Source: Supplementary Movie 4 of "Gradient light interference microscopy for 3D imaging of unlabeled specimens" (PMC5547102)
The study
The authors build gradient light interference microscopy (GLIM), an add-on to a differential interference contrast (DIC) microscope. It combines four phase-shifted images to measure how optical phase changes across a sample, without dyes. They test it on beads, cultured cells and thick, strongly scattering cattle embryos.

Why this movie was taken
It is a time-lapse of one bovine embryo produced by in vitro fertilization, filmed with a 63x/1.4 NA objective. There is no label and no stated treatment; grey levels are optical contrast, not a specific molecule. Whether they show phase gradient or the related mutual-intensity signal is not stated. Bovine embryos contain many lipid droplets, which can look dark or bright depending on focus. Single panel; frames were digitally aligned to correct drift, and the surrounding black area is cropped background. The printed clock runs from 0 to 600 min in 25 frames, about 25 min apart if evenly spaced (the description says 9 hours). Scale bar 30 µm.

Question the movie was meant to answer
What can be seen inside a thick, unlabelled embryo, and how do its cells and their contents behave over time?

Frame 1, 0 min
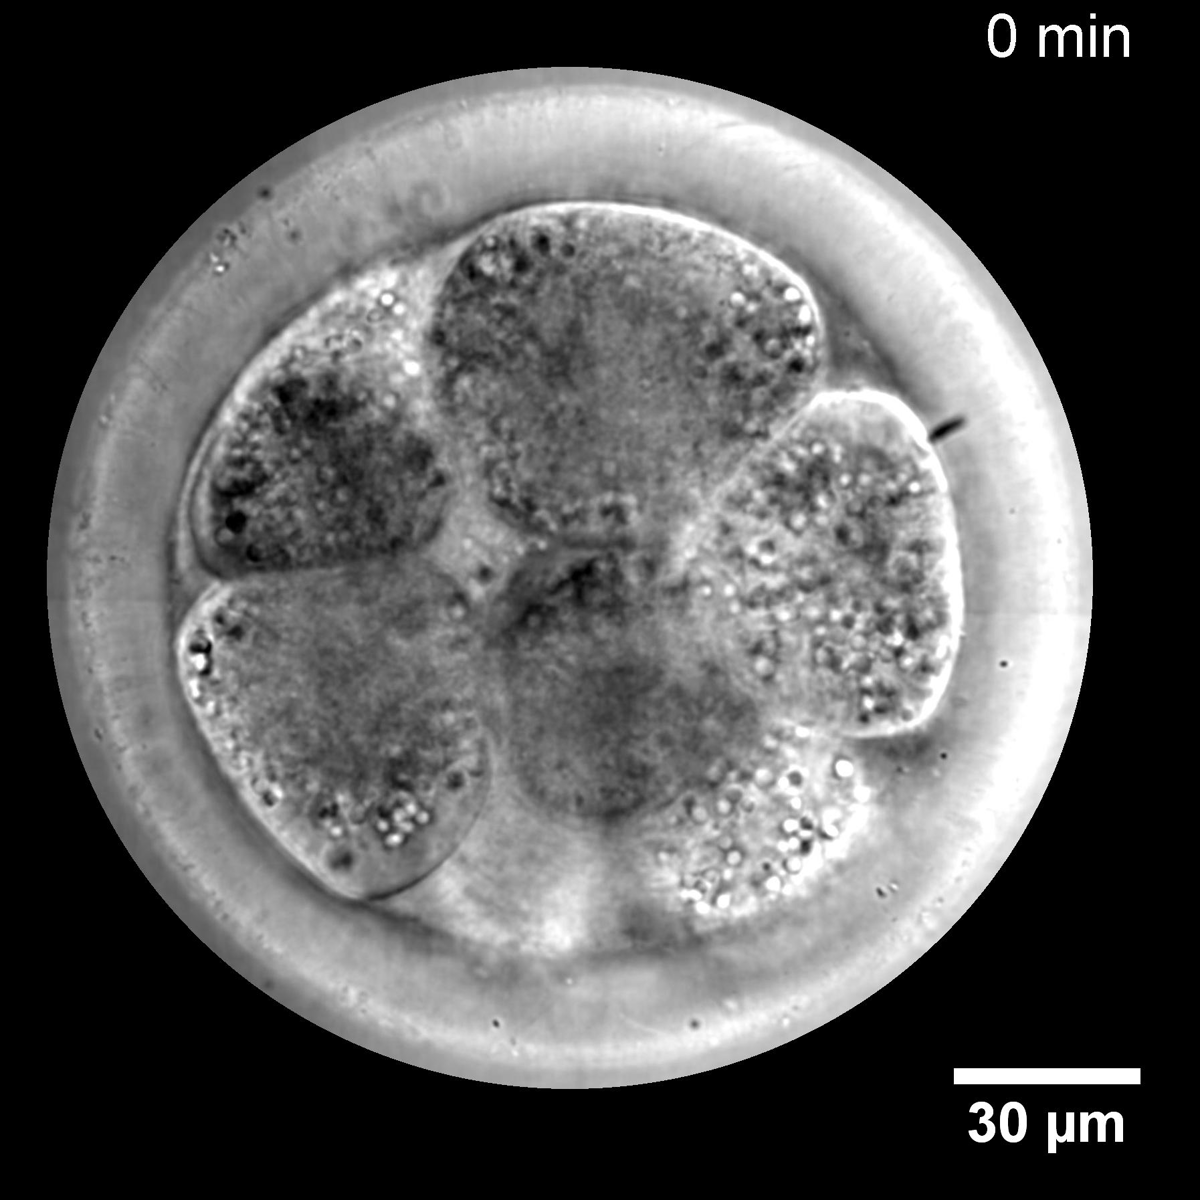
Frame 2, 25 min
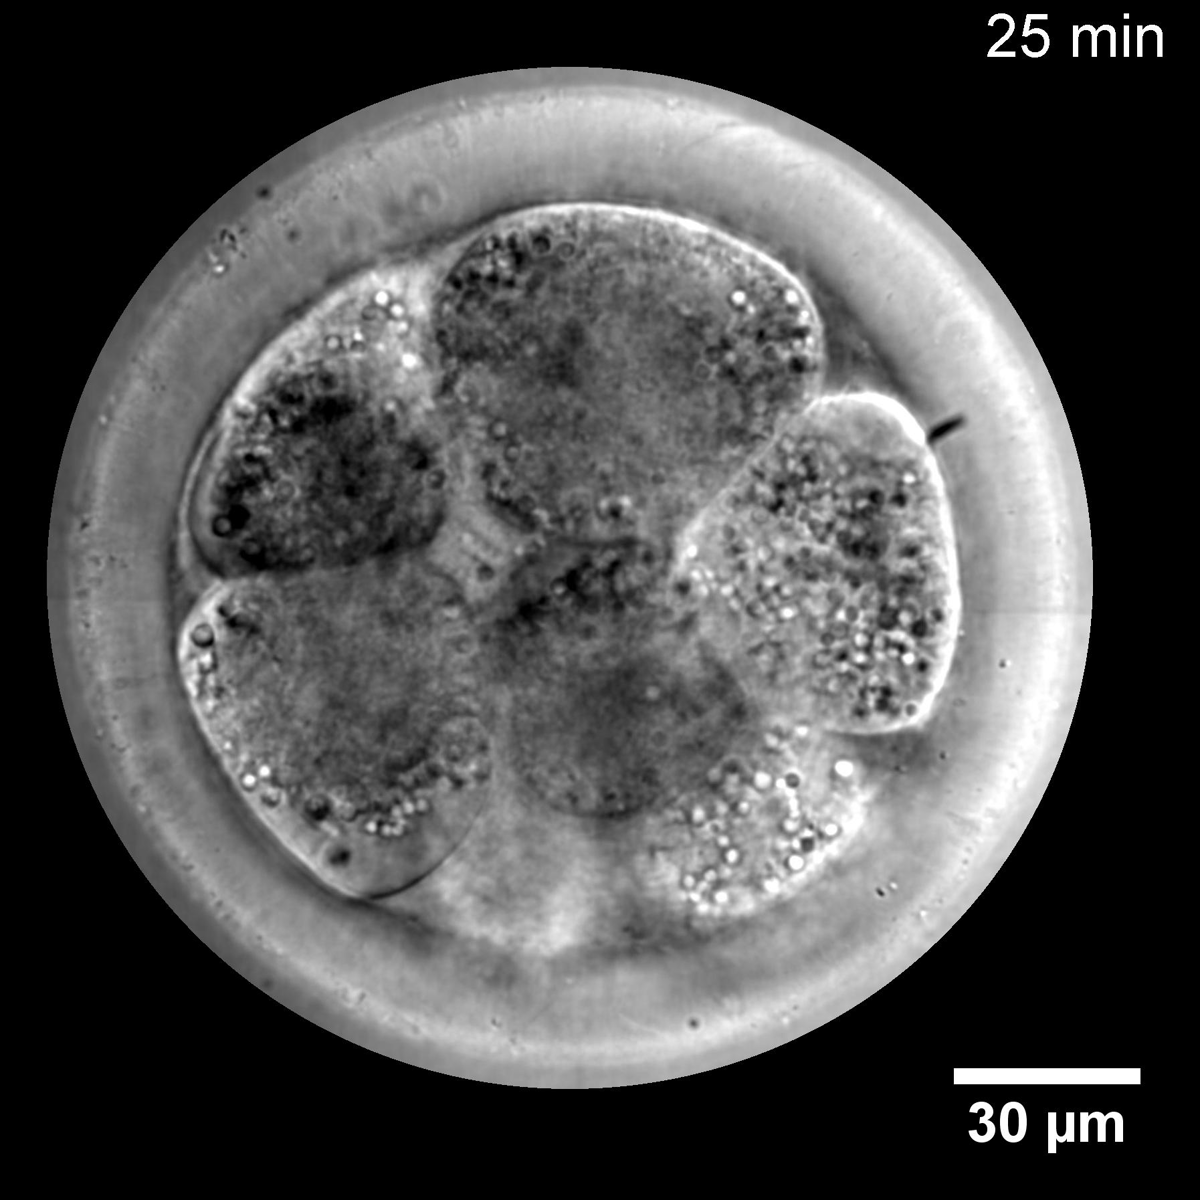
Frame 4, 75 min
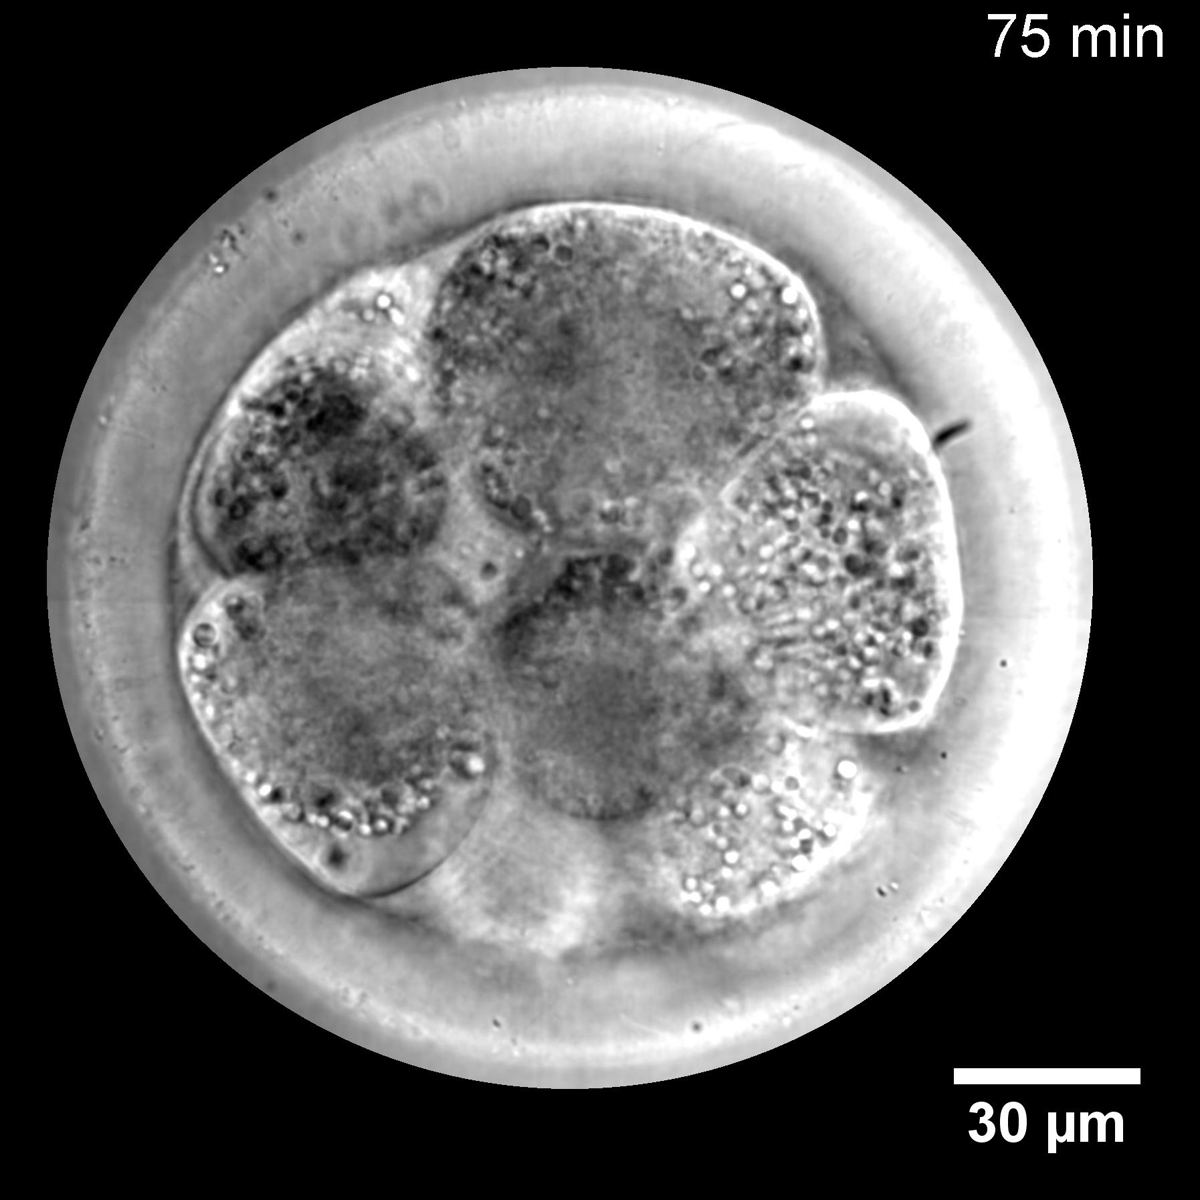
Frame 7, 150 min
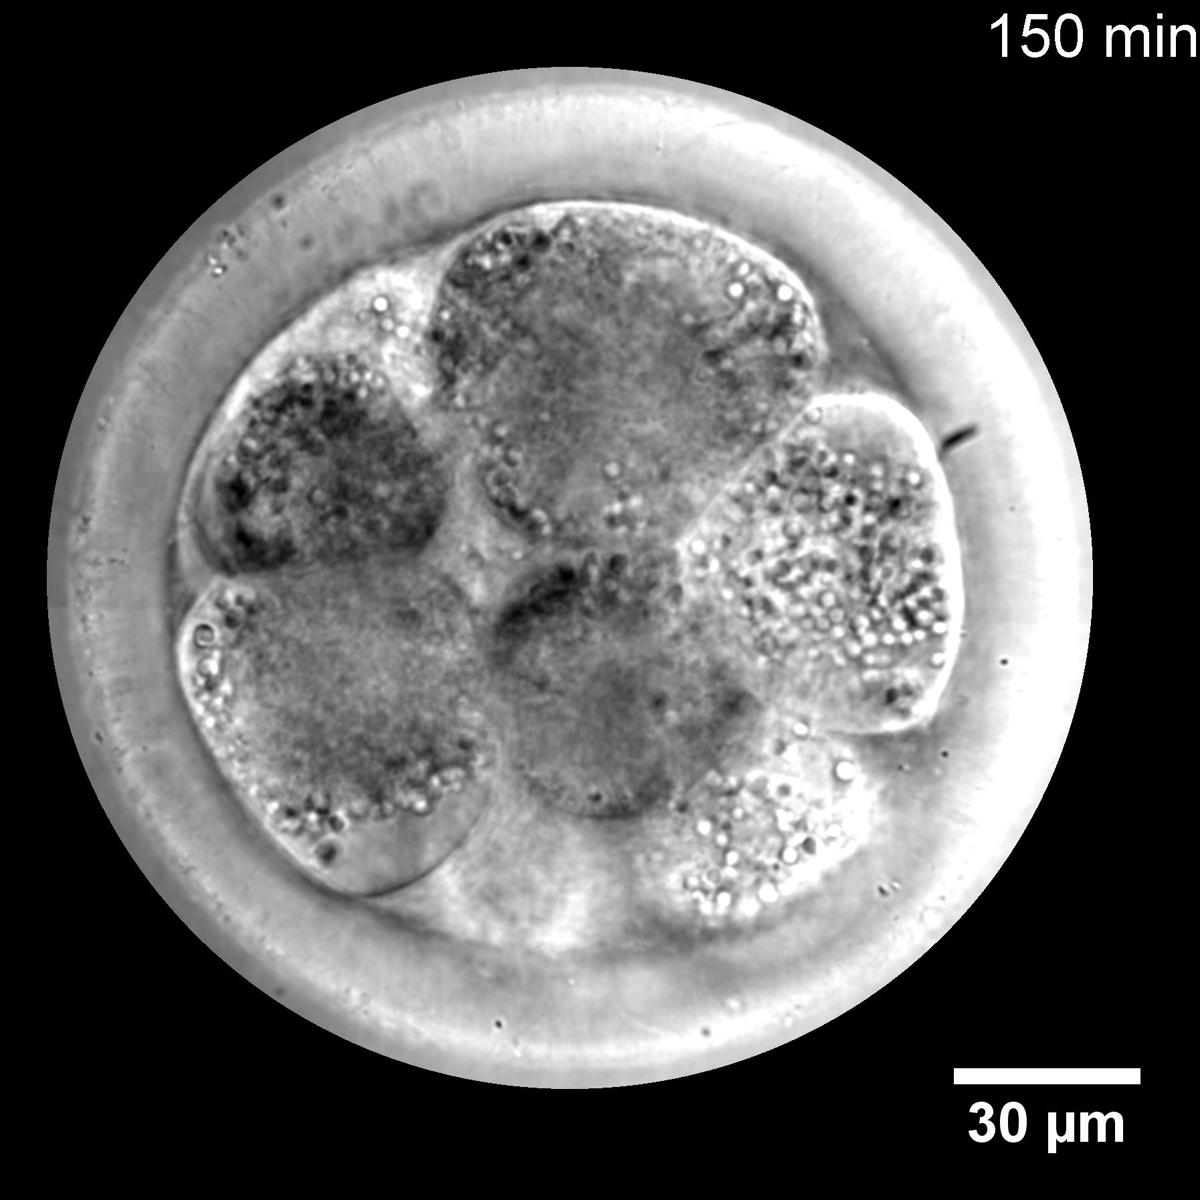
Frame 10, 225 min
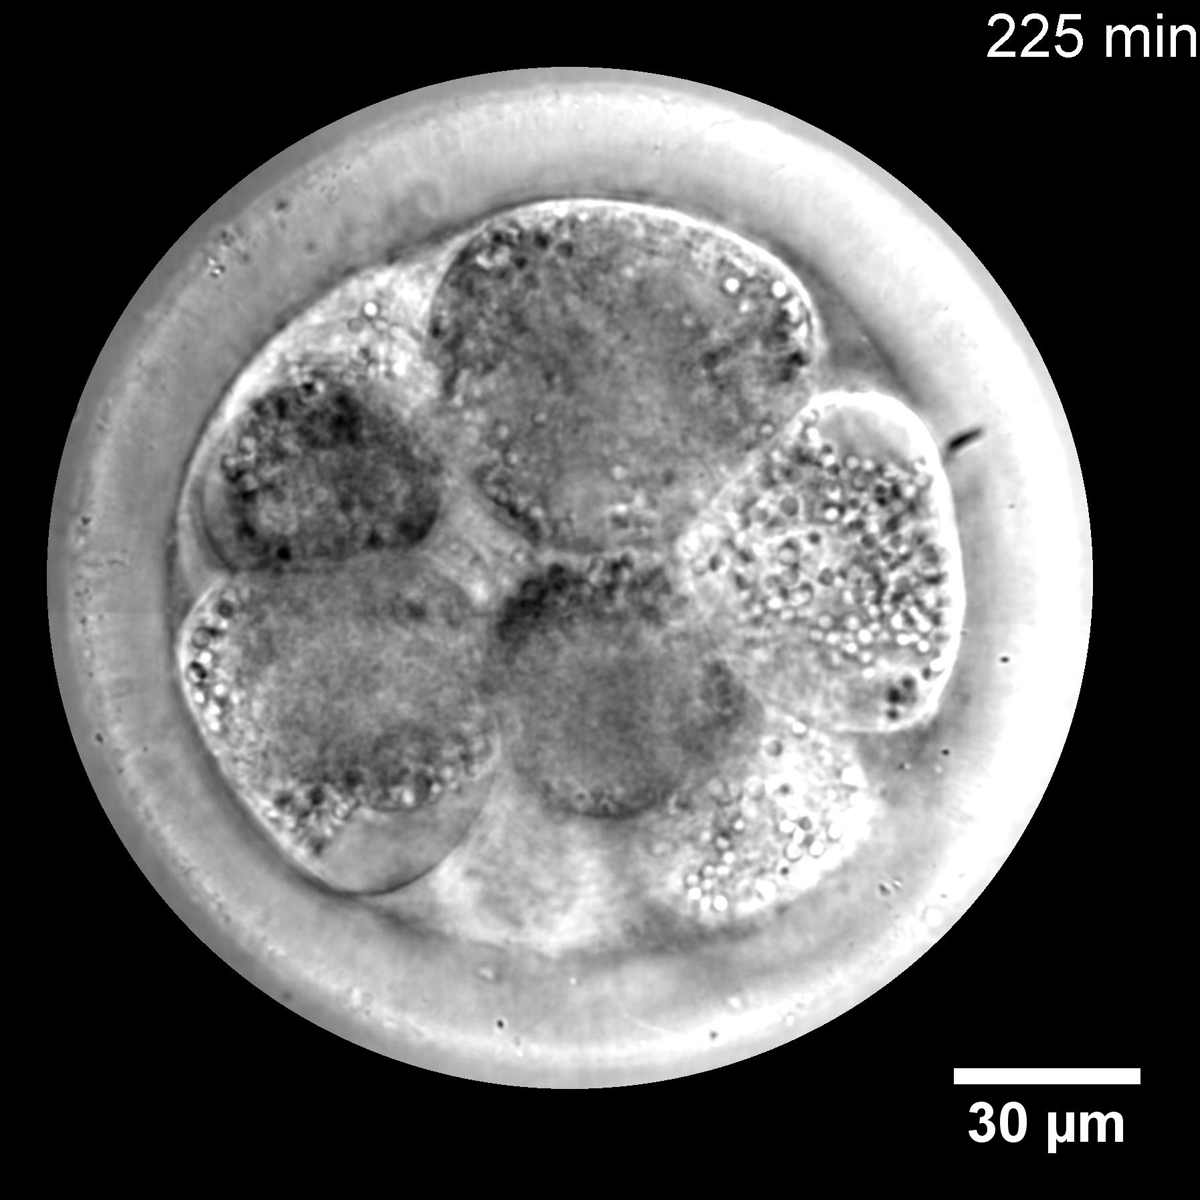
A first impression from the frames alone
A smooth, droplet-free crescent expands and is sealed off from the droplet-filled cytoplasm. Seen: the droplet arc, convex toward the zona at first, flattens by about 125-150 min into a nearly straight border. Outside it a lens-shaped smooth zone grows (earlier notes: from about 60-110 to about 150 µm² by 125 min, peak near 240 µm² at 500 min). Droplets line up along the chord but almost none enter, for hours, while droplets elsewhere in the cell keep moving. Inference: a chord plus a smooth circular arc is the shape expected of a bleb, or of a separate organelle-free fragment lapping the cell. An actin-rich or gelled cortical territory that excludes droplets could look the same. It could be early decline or normal segregation. The background does not explain it.

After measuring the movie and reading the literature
Fat droplets retreat, leaving a clear cell cap
Over ten hours in one cell of a cattle embryo, fat droplets drew back from one side and left a smooth clear cap; similar caps were seen in one more of six cells judged in that embryo and in two of four in another embryo, with the cause untested.

The deciding tests, a z-stack and a membrane dye, cannot be run on this movie. What follows shows that the clear cap is real; why it forms, and whether it is still joined to the cell, remain untested.

In one cell of this cattle embryo, droplets retreat from one side. The droplet front lies about 6 µm from the outer arc at the start, about 10 µm at 125 min, then mostly 11-12 µm; the later rise is not significant. The front turns from a bulging arc into a nearly straight row. Blobs in the smooth zone fall from 19 to 0-5, while the neighbouring droplet band keeps 17-28. My areas are larger and the fold-change smaller than first noted. Zona texture is steady, though slight arc widening leaves room for a small focus change.

The cell outline does not swell but moves in by about 1.5 µm. That favours withdrawal of droplets over a filling bleb. 'Sealed off' is neither shown nor disproved. A continuous line is easy to detect on the outer arc (score 33-49) and is mostly weak on the border (0-9), but one frame reaches 19.8, and cell contacts here can be faint. A dark body that starts below the row ends up in it. In the close-up it is joined by a tongue of droplets, so the border may simply have passed it. I lean towards one continuous cell with a one-sided cap (about 55%) over a separate fragment (about 20%).

By eye, 2 of 6 judgeable cells in this embryo have such caps, the second clearing from about 375 min. In Movie 3, 2 of 4 late cells in good focus have one; the measured one fluctuates in width rather than growing steadily. One of those two lysed about a day later and its neighbour did not lyse then. Clear caps also appear at the one-cell stage before division. A cap alone therefore does not mean death. Movie 9 shows the same embryo as Movie 4.

The paper prints this embryo with the cap visible at 250 min in Supplementary Fig. 8, to compare microscopes. I found no description or measurement of the cap in the text passages, Figs 4-5 or supplement text read. The nearest phenomenon I opened is the cytoplasmic halo of human zygotes. What is left as new is its one-sided, droplet-lined form in a few late bovine cells: modest interest.

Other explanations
1. Bleb or separate organelle-free fragment, about 20%. For: lens shape, sharp border, droplets lined along it, 0 certain crossings, a faint curved line near the body in frame 9. Against: the outline does not swell and no continuous line like the outer arc is found. A thin, oblique or late membrane is not excluded.
2. Part of a neighbouring or deeper cell, or a tilted cell changing its section, about 14%. For: one plane, overlapping pale cell, 1.5 µm shift of the arc. Against: one outline from frame 1, sharp throughout.
3. Cell rotation or settling carrying a static cap into view, about 6%. Not testable without z.
4. Focus drift or display artefact, about 5%. Against: steady zona texture and steady blob count in the band. For: slight widening of the arc.

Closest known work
Nearest opened: PMC8620661 (passages): the human cytoplasmic halo at fertilisation, condensation of organelles, described as a marker of microtubule-organised translocation to the centre. Same: clearing of the cell edge by organelle withdrawal. Differs, and left as new: a one-sided cap with a droplet-lined border in late cleavage bovine cells, lasting hours.
- PMC11092204 (passages): human fragmentation, including bleb-like pseudo-fragments; those examined contain mitochondria and other organelles. Relevant to rival 1.
- PMC10217358 (passages): bovine and porcine droplets by stage; no cap in the passages returned.
- PMC4816511 (passages): roughly symmetric lipid between ovine sister blastomeres; no cap in the passages returned.
- PMC4650301, PMC5498032 (abstracts only): actomyosin or myosin-1 affects droplets in zebrafish embryos.
- PMC5547102 (source, passages and figures): shows it, does not describe it.

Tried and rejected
- My first claim that a droplet crossed the border: withdrawn after the close-up.
- Steady cap growth in Movie 3: the lower-left cap goes about 6.2 to 11.2, back to 8.0, then 10.6 µm; rho 0.12 (p 0.40) or 0.39 (p 0.005) by threshold. Reported only as lasting. The lower-right cap was judged by eye; its window texture was erratic, 4.5-22.
- Cap as a death sign: 1 of 2, plus caps before the first division.
- Zona phase correlation jumped 2-5 px after frame 16, while zona decorrelation stayed 0.01-0.06. I treat the jumps as unreliable.
- Radial areas have notches and an edge strip, so depth is the main measure.
- Ten searches found no cleavage-stage bovine match.

